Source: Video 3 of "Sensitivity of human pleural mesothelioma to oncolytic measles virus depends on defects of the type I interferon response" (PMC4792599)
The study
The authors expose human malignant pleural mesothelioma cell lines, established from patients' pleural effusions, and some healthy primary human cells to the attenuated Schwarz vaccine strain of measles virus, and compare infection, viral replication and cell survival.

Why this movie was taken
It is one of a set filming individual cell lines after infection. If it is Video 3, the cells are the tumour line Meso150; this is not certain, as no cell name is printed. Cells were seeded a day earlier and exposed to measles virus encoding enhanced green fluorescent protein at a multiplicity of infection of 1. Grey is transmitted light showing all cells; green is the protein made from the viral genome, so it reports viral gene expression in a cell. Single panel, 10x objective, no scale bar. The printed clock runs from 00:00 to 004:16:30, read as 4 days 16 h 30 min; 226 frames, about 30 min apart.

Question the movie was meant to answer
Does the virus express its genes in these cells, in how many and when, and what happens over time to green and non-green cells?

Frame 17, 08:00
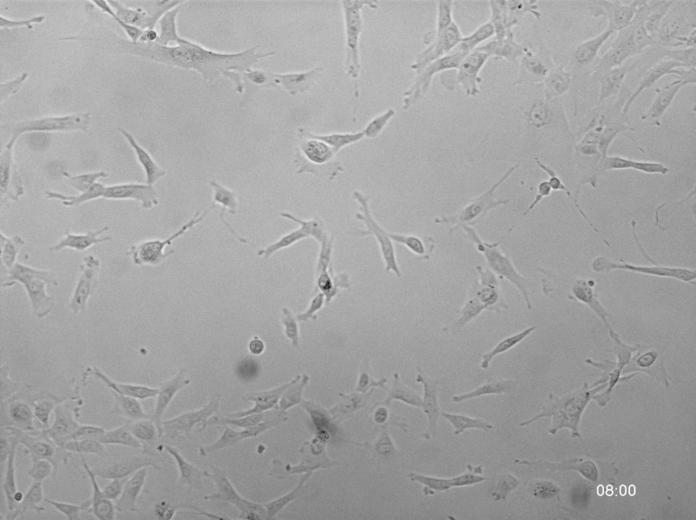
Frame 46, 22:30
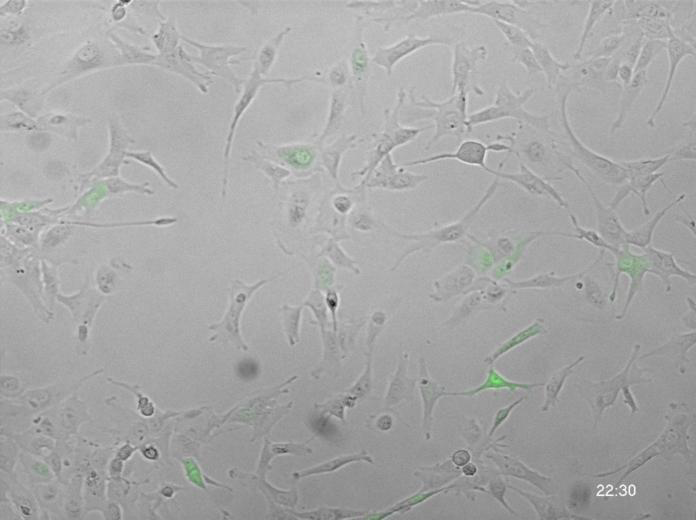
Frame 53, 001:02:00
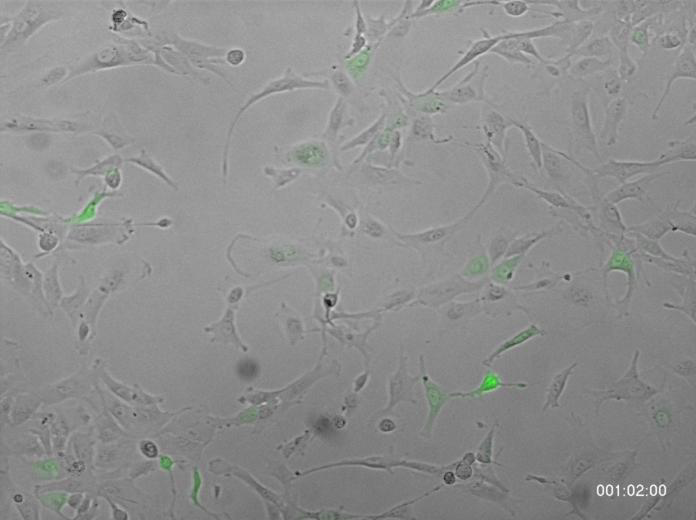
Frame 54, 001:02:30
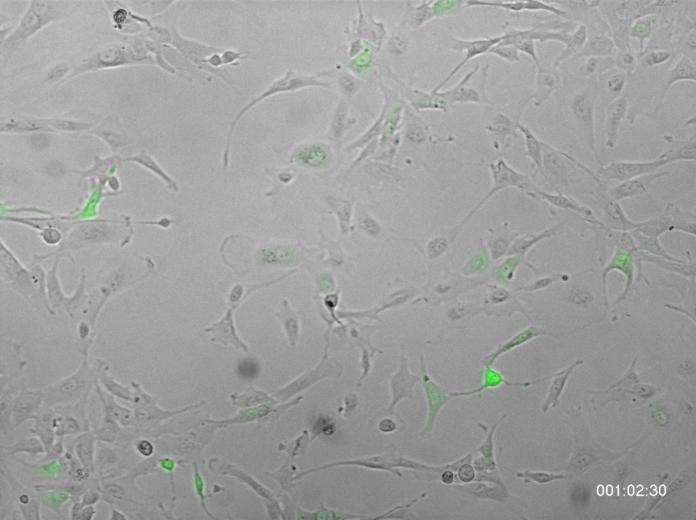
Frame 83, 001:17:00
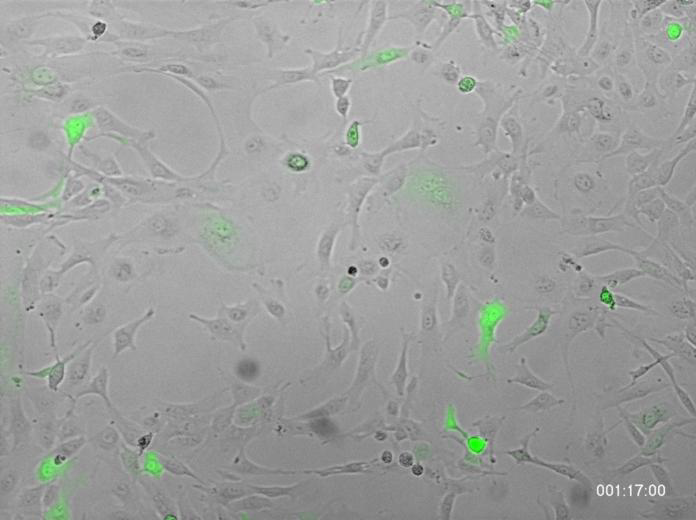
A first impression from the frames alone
Abrupt GFP gain by a contacting cell with matching loss from the donor, without merged bodies. The notes record that the recipient becomes bright within one half-hour at 001:05:00 while the donor loses about 40% of its signal, and the bodies stay distinct. Known: new transcription and translation would not normally fill a cell so fast. Inference: a cytoplasmic opening wide enough for protein formed but did not expand to full fusion, perhaps then closing. The same opening could carry viral ribonucleoprotein and seed infection without released particles. The recipient's rounding raises the possibility that mitotic cells can be reached this way.

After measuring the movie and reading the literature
Infected cell shares contents, then probably fuses
In one pair of measles-exposed tumour cells, green protein left one cell as a separate unlabelled cell nearby lit up within half an hour, and about two and a half hours later the two appear to have joined, while a second pair in the same film clearly became one cell with two nuclei.

A measles-infected cell can fuse with a neighbour, and free GFP should then pour across. The first reader saw such a pour in the left cluster and proposed a narrow opening that never became full fusion.

What counts against the simple version comes first. At frames 59-60 no GFP bridge is measurable between the supposed donor and the recipient, while a faint one leads to a third green cell. Touching is therefore not shown, and that third cell may have contributed. Two nuclei are not resolved in the pair, and there is no membrane label.

The pour itself stands. One round unlabelled cell, followed with its granule, is at background in frame 58 and bright in 59, while the cell above loses 42%. Their sum goes from 25.7k to 28.7k, and with the third cell from 43.1k to 44.7k. Among 1870 links of bright objects, 40 fell by more than 30%; only 1 of 40, this one, had a matching gain in nearby dark area, at 1.5 times the loss against 0.54 for the next. The test did not pick up a visible fusion at frame 102, so it shows that chance is unlikely, not how often transfer occurs.

The interpretation needs correcting. The first reader stopped at frame 61. A donor-recipient bridge then grows from 1 to 25 to 65, and between 63 and 64 the round body disappears while the donor area rises from 20.6k to 38.3k and the sum is nearly kept. One larger cell spreads, leaving a strand and a small green body. Fusion in two steps, 2-2.5 hours apart, is the best reading of this 1 pair; engulfment or overlap is not excluded.

The firmer case is 1 other pair. From frame 101 to 102 a bright round cell drops by half as a flat cell fills, total 75.7k to 80.3k, and two nuclei then lie in one green cytoplasm. Here merging follows within about one frame, so the long delay rests on 1 pair.

Measles GFP flow into adjacent cells is known (PMC6879720), as is pore opening followed by slower expansion (PMC2646142). The paper lists syncytia in Videos 4, 6, 7 and 8 and leaves out Video 3; its plot of these movies shows Meso150 nearly flat. What is left is small: fusion occurs in this one field, whose line is inferred. Spread of viral genomes, pore closure and mitosis of the recipient are untested.

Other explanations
1. B is a joint or main source: about 20%. For: the only measurable GFP bridge at 59-60 runs to B (6 and 9 units), and growth may hide part of B's loss. Against: B's net loss is 1.4k against 10.9k from the upper donor, and the upper donor's fall would need another cause.

2. Narrow opening that never widens, or closes (first reader): about 12%. For: separate bodies at 59-63, donor flat at 13-14k in 60-62, no visible bridge at 59-60. Against: bridge of 65 at 63 and loss of the round body at 64 with GFP kept.

3. Engulfment or overlap at 63-64 in place of fusion: about 18% for that step. For: a small dark green body lasts to at least frame 85; overlap alone would raise the bridge value. Against: one larger cell then spreads.

4. Coincidence of donor shape or focus change with new expression in the recipient: about 4%. For: 39 of 40 other large drops have no matched gain, so drops do occur for other reasons. Against: 1 of 40 for the match, and 0 to 13.9k in 30 min.

5. Swap of cells or display artefact: about 2%. Against: continuous path, granule, no global step.

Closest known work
PMC6879720 (opened, passages) is nearest: it states that cytosolic GFP rapidly flows from measles-infected into adjacent airway epithelial cells, infers pores that do not expand, and says pores expand rapidly into syncytia in immortalized monolayers. Same: abrupt GFP flow with separate bodies. Differs: polarised primary epithelium without fusion.

PMC2646142 (opened, passages): stable pore formation is separable from slower expansion in reovirus FAST fusion, with two-stage fusion cited in worm and yeast. Same kinetics in kind, different fusogen.

PMC6931088 (opened, passages): review of syncytia in oncolytic virotherapy, measles included; no such event in the passages read.

PMC6023113: seen only as a search result.

Left as new: one pair with 2-2.5 h between sharing and apparent merging, and one binucleate fusion, in a movie the paper does not list as syncytial.

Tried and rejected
Swap, stage jump, repeated frame, saturation and global display change: checked and rejected. The first bridge test failed on an import and was rerun. The bridge at 59-60 came out against direct donor-recipient contact. Nucleus counting in the left pair was not decisive. Automatic onset searches gave many false hits from merged labels and moving cells, and the strict one missed the frame 59 event; the matched-gain test did not pick up the frame 102 event, so no frequency is claimed. Frame 70, 83 and 172 candidates dropped: no losing donor shown.

